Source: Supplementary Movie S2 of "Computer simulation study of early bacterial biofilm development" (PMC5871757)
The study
The authors model the early stages of bacterial biofilm formation with a simulation of individual rod-shaped cells that grow, divide and diffuse on a surface, and compare it with microscope images of the Gram-negative bacterium Pseudomonas putida.

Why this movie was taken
It records surface growth of strain MRB52, a non-motile derivative of wild-type KT2442 with a deletion of fleQ, the gene for the master regulator of flagellar biogenesis and biofilm formation. A companion movie shows the wild type. Cells were allowed to attach to a polystyrene microtiter well, washed, overlaid with LB medium (no dextran sulfate is mentioned) and kept at room temperature without shaking. Single panel, phase contrast, inverted microscope, 40X objective; no fluorescent marker. The stated starting point is a single cell, imaged every 2 min for 270 min. The file has more distinct frames than this implies, so the exact time per frame is uncertain. No clock or scale bar is visible in the first and last frames.

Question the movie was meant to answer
How do the cells grow, divide and arrange themselves on the surface over time?

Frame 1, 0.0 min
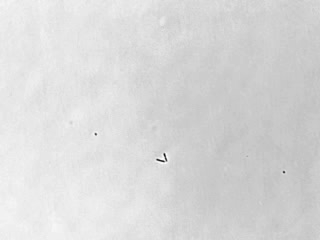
The system is a founder pair of *Pseudomonas putida* on polystyrene under still LB medium, the smallest starting unit of a biofilm. Each Gram-negative rod elongates by adding wall along its sides, then builds a septum at mid-cell and splits into two daughters. On a surface, the daughters' arrangement depends on how firmly they adhere, how they push on one another as they grow, and whether they can move away. Strain MRB52 lacks FleQ, so it makes no flagella and cannot swim. In other work on *P. putida*, FleQ also links the second messenger c-di-GMP to biofilm growth and activates the gene for the adhesin LapA, and a fleQ mutant failed to fix itself to polystyrene although a mutant lacking only a flagellar motor part attached normally (PMC5026340). Adhesion is therefore probably weakened too. The movie asks what pattern growth, division and passive displacement produce without swimming.

The founder has probably just divided: instead of the stated single cell, two short, similar rods meet near one pole in a tight V. Sisters often hinge this way when the last wall connection at the septum gives way unevenly, though two cells that settled side by side would look the same. Neither rod shows a clear mid-cell constriction, which leaves their stage in the cycle open, because constriction is seen only near its end. Phase contrast shows cell bodies, but would not reveal adhesins or thin matrix holding them.

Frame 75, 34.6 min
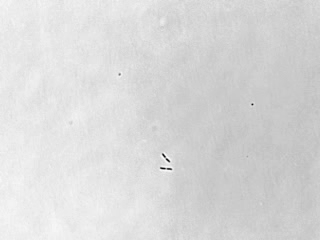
Both founders have elongated by about a third and are now dividing almost in step, each showing a pale gap at mid-cell. That synchrony supports their being sisters. The constrictions were becoming visible by about 11 to 17 min, so these rods were probably already well into their cycle at the start. Each new pair of daughters stays aligned end to end, probably because the septal wall or outer membrane still links them; phase contrast cannot tell whether their cytoplasms have already separated.

The founders' contact proved weak. Their V narrowed until they lay side by side by about 21 min, then reopened to nearly a right angle by about 24 min, and by 27 min open medium separated them. The lower pair kept turning after that, most recently from nearly parallel to its neighbour to a wide angle. Cells that no longer touch cannot be turned by growth pushing. Brownian motion or slight convection on a loosely held cell probably does it. In other work fleQ mutant cells on polystyrene showed Brownian motion while the wild type and a flagellar motor mutant stayed fixed (PMC5026340), so weak adhesion is the likelier reason, not the lack of flagella.

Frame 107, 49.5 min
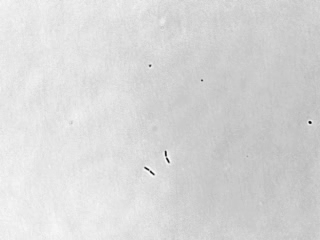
The two daughter pairs now hold the surface very differently, although they share a genotype. The lower pair is barely restrained: it drifted into its neighbour by about 37 min, with one daughter apparently hidden at the overlap, parted by about 40 min and moved away. It turned through widely different angles every few minutes, and these reversals favour Brownian motion over steady flow. It stays in focus, so it probably lies close to the surface under gravity or a weak tether. Contact again failed to make the cells cohere.

The other pair turned around the time of contact, then kept its place to within about a tenth of its length since about 40 min, suggesting at least one firmer attachment. Both pairs lack FleQ, so the deletion cannot explain the difference between them. In other work fleQ mutant cells as a population were not immobilised on polystyrene (PMC5026340), which makes the held pair the exception.

Both pairs lengthened by roughly a tenth, so growth continues. The loose daughters travel as one unit, supporting a remaining polar link. In the anchored pair that link now bends as its upper daughter pivots, probably as septal connections loosen.

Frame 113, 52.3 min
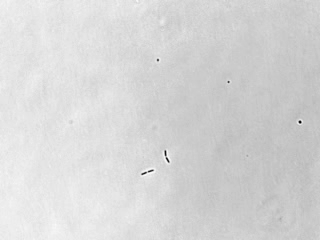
The two daughter pairs still differ in how the surface holds them, and the loose pair now looks more like a tethered rotor than a drifter. It swung through about 60° while its junction barely moved, and its daughters stayed end to end, so the polar link carries the turn. The pair is unchanged until about 51.4 min and then appears turned, but the movie repeats images, so the swing's speed and route are unresolved.

Nearby suspended particles moved farther and in different directions, one away from the cells and another toward them. That argues against uniform flow and fits Brownian motion, which can turn a rod without flagella. A free pair would be expected to wander as far as it turns, so a weak attachment near the septum is probably acting as a pivot, though one small displacement could be chance.

The anchored pair kept its place and bend. Neither pair lengthened measurably, as expected for so short an interval.

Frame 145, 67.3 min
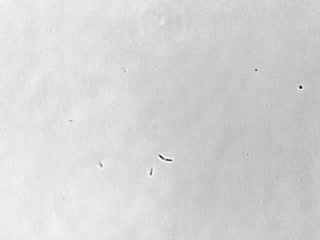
The loose pair has completed cell separation, and its daughters are dispersing instead of founding a cluster. A clear gap and kink opened between them by about 57 min. By 62 min they lay roughly four cell lengths apart, and now about seven. In other Gram-negative bacteria, amidases split the shared septal wall while Tol-Pal draws in the outer membrane and also promotes cutting of septal wall (PMC7391070); similar machinery probably cut the last link here. Brownian motion then likely carried the daughters apart, since they lack flagella and growth cannot push cells that no longer touch. The joined pair had kept turning while its centre stayed within about a quarter of its length from 46 to 57 min, which supports a weak pivot; neither daughter stayed there afterwards, so that hold was probably lost at or near separation. Both daughters have also faded while the anchored pair stays sharp, so they have probably lifted or tilted off the surface.

The anchored pair straightened, then swung about 50° and bent again while its middle hardly moved. Its daughters remain joined and have lengthened slightly, so its attachment probably lies near the junction and allows rotation.

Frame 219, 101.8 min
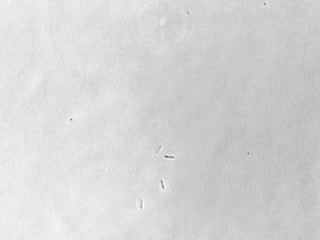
The second pair has now separated, yet its daughters disperse far less than their cousins. A gap opened at their sharply bent junction by about 69 min and was clear by 72 min, some 12 to 14 min after the loose pair; each cell has since turned through wide angles while its centre stayed within about a cell length of where separation left it. A flexible surface tether on each would explain turning without travel, so the single attachment I placed near the junction looks wrong. The anchored cells now show paler contrast, one especially, suggesting tilt or slight lift.

The loose cousins came within about a cell length of each other, almost end to end, near 83 min, and one came as close to the anchored cells near 90 min; each approach ended in parting, without clear contact. One probably stood upright near 78 min, appearing as a compact dark spot where its rod was expected, then lay down again, and the same happened near 86 min.

All four have lengthened by roughly a third. Pale mid-cell bands, visible in several from about 90 min, suggest the next septation is beginning nearly in step. Attachment therefore governs dispersal here without visibly changing growth.

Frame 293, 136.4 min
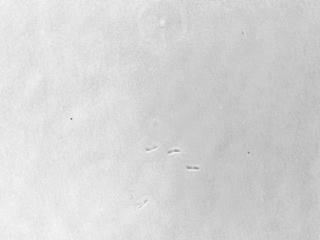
The four cells are nearing the end of a second round of division almost in step. Each is more than a third longer and shows a pale mid-cell gap, clear in most by about 125 to 131 min, so the field now probably holds eight daughters in four end-to-end pairs. Comparable stages recur after roughly 80 to 100 min, if the labelled times hold. The slight bend in one pair suggests its septal link is already loosening.

Only one cell kept its place while turning, as expected for a flexible tether. The paler of the two cells I called anchored left right after 102 min, moving two cell lengths by the next image, so attachment here is probably reversible and its fading may have marked the release. It and the two cousins wandered over several cell lengths and reversed course, and for the cells that could be followed the mean squared displacement grew no faster than in proportion to time, as in Brownian motion and unlike directed travel. Near 105 to 108 min two of them showed one sharp and one blurred end, so they were probably tilted; one repeatedly faded and sharpened, probably lifting off the surface and settling again.

From about 116 min a wanderer lay beside the tethered cell, near 119 min it met it pole to pole in a V, and it had parted by 125 min. Chance contact can thus mimic the founders' V, leaving their synchrony as the better evidence for sisterhood.

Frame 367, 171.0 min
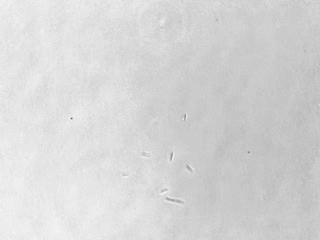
Cell separation now lags well behind septation and differs between pairs. All four pairs showed mid-cell gaps by about 131 min. The tethered pair came apart by about 141 min and a second by about 144 min. A third stayed joined, bent at its junction by about 164 min, and was two cells by 167 min. The fourth is still joined and has lengthened to roughly twice the length of a free daughter, so its cells kept growing while linked. Growth thus remains roughly in step, while cutting of the last septal wall and outer-membrane links probably varies from cell to cell.

The field now holds eight rods, confirming the earlier count: six single cells and one pair. Several met near 147 and 158 min, but most contacts dissolved within minutes, so the daughters scatter by probable Brownian motion rather than forming a microcolony. One stood nearly upright at about 144 min and two did at 147 min, then apparently lay down. In almost every image since the tethered pair split, one rod has stayed within about half a cell length of its site, so one daughter probably kept the attachment while its sister wandered off, although crossings leave some doubt about identity.

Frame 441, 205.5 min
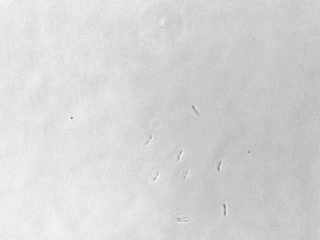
The eight cells are now in the growth phase of their next cycle while staying a scattered population. The last joined pair, still straight and linked near 175 min, was two offset rods by about 178 min, nearly 50 min after its mid-cell gap appeared, so cutting of the final envelope links was delayed rather than blocked. These sisters stayed close, crossed or overlapped near 189 to 192 min, then lay about four cell lengths apart by 205 min. Even close kin thus fail to cohere, and three cousins that touched near 175 to 187 min also separated.

The count stays at eight, but free rods are roughly 40 to 50% longer. Slight mid-cell notches in one or two hint that a third septation is starting, as the earlier interval predicts.

The rod at the old tethered site was still there at about 172 min and then moved off, so that hold outlasted two cell separations but did not last. Since then no rod has clearly kept its place. Paths reverse, fitting Brownian motion. The group's centre shifted about two cell lengths; weak convection may contribute, though eight randomly moving cells could give such a shift by chance.

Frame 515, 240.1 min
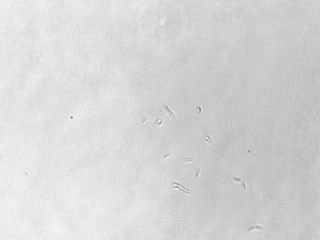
The population is in its third round of division, and again cell separation, not growth, is the staggered step. Septal notches were clear in some rods by 211 to 217 min. Two pairs had come apart by 223 min, a third by 234 min and five by 237 min, leaving short daughters about half the length of the joined pairs. Three pairs remain linked. All sixteen daughters could be counted at 234 and 237 min; about fifteen are resolved now, the other probably overlapping a linked pair. Two of the free daughters touch at an angle, like a kinked pair, but had lain apart a few minutes before.

One pair bent almost to a right angle near 217 min, straightened by 223 min and is still joined now. The last link thus acts as a flexible hinge, so bending, which I had read as a sign of imminent separation, is a poor predictor of its timing.

Three rods touching near 217 min soon parted, and two compact bodies now suggest daughters standing nearly upright. Eight cells becoming sixteen has still built no microcolony, consistent with weak adhesion.

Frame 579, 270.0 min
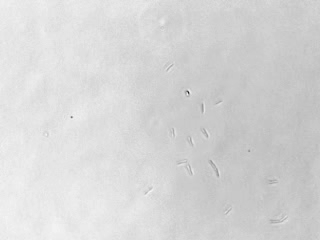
The population is finishing its third round of division as sixteen scattered daughters: twelve single rods and two linked pairs. All sixteen are resolved again by about 242 min, so the one missing earlier was probably hidden against a neighbour. A sixth pair separated by about 248 min. The last two stay joined, and one folds, straightens and bends again, so its hinge flexes without breaking. Many free rods are roughly a fifth longer, so the next growth phase has begun while envelope cutting lags in those pairs.

Contacts still dissolve: a rod lying across a linked pair near 245 min, a close trio near 248 min and three rods strung end to end near 262 min all dispersed within a few minutes. Two rods now touch at an angle, but how long they will stay is unknown. Another probably stands upright. Three rounds of division, roughly 90 to 100 min apart on the labelled clock, have thus produced a loose population, not a microcolony. Weak adhesion plus Brownian motion explains this best, and fits other work in which fleQ mutants, but not a flagellar motor mutant, failed to fix to polystyrene (PMC5026340).

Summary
Rods of non-motile *Pseudomonas putida* ΔfleQ grew and divided near the surface, but their daughters scattered instead of building a microcolony. Two founders, probably sisters, showed four daughters by about 35 min, eight by about 136 min and sixteen countable by about 234 min. Each rod elongated, formed a mid-cell septum and stayed joined to its sister by a flexible polar link, which was cut after a variable delay. Septation stayed nearly in step, with rounds roughly 90 to 100 min apart on the labelled clock. The movie holds only 98 distinct images, each repeated about six times; if they were taken every 2 min as stated, the record spans about 194 min and the rounds were nearer 65 to 70 min.

Freed cells turned, moved about one cell length per image, reversed and parted after contact. Their displacement grew no faster than expected for diffusion, so without flagella Brownian motion probably moved them, with possible weak convection. One lineage held its place while turning from about 40 to 172 min, through two cell separations, moving typically a sixth of a cell length per image, but no hold proved lasting.

I had read fading cells as lifting off. A nearly stationary speck sharpened between 52 and 102 min as the cells paled, so focus drift probably explains the general paling; single cells that faded and sharpened again while others did not were probably tilting or lifting.

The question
The movie answers the question clearly for growth and division and partly for arrangement. The count doubled three times (0, 52, 102, 205 and 270 min). Sisters first lay end to end (52 min), then dispersed as singles (102 and 205 min). At 270 min, twelve single rods and two linked pairs lay scattered, with no cluster. Two nearly stationary specks, which shifted by only about half a cell length, show that this spread is not stage drift.

The wild-type companion movie shows the contrast: its cells stay in one compact, touching cluster with about a third of the mutant's final spread, if the magnification is the same. Other work supports weak adhesion: fleQ mutant cells jiggled by Brownian motion on polystyrene, while the wild type and a flagellar motor mutant stayed fixed (PMC5026340), so losing flagella alone is not enough. Phase contrast cannot show which adhesin or matrix is missing. This movie also opens with two cells, so division of the stated single founder is not seen.

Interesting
1. Cell separation lagged septation unevenly. One pair stayed linked for nearly 50 min after its gap appeared, and other links bent repeatedly without breaking. Envelope-cutting enzymes may vary between cells. I am confident of the delay, not its cause. A membrane dye, cytoplasmic photobleaching and amidase or Tol-Pal mutants would test it.

2. Genetically alike cells differed in attachment: one lineage held its place while turning, and probably passed the hold to one daughter at each division, while its sisters wandered. Attachment may be patchy and reversible without FleQ. I am confident of the difference, less of cell identities after about 141 min. High-speed tracking under gentle flow, with labelled adhesins or an adhesin mutant, would test it.

3. Compact dark bodies appeared near 78, 86, 144 to 147, 240, 254 and 270 min, probably rods standing nearly upright. They could be held by one pole, or be tilting freely. I am fairly sure of the tilt for some, unsure of polar attachment. Three-dimensional imaging with surface-sensitive fluorescence would show whether a pole touches the plastic.

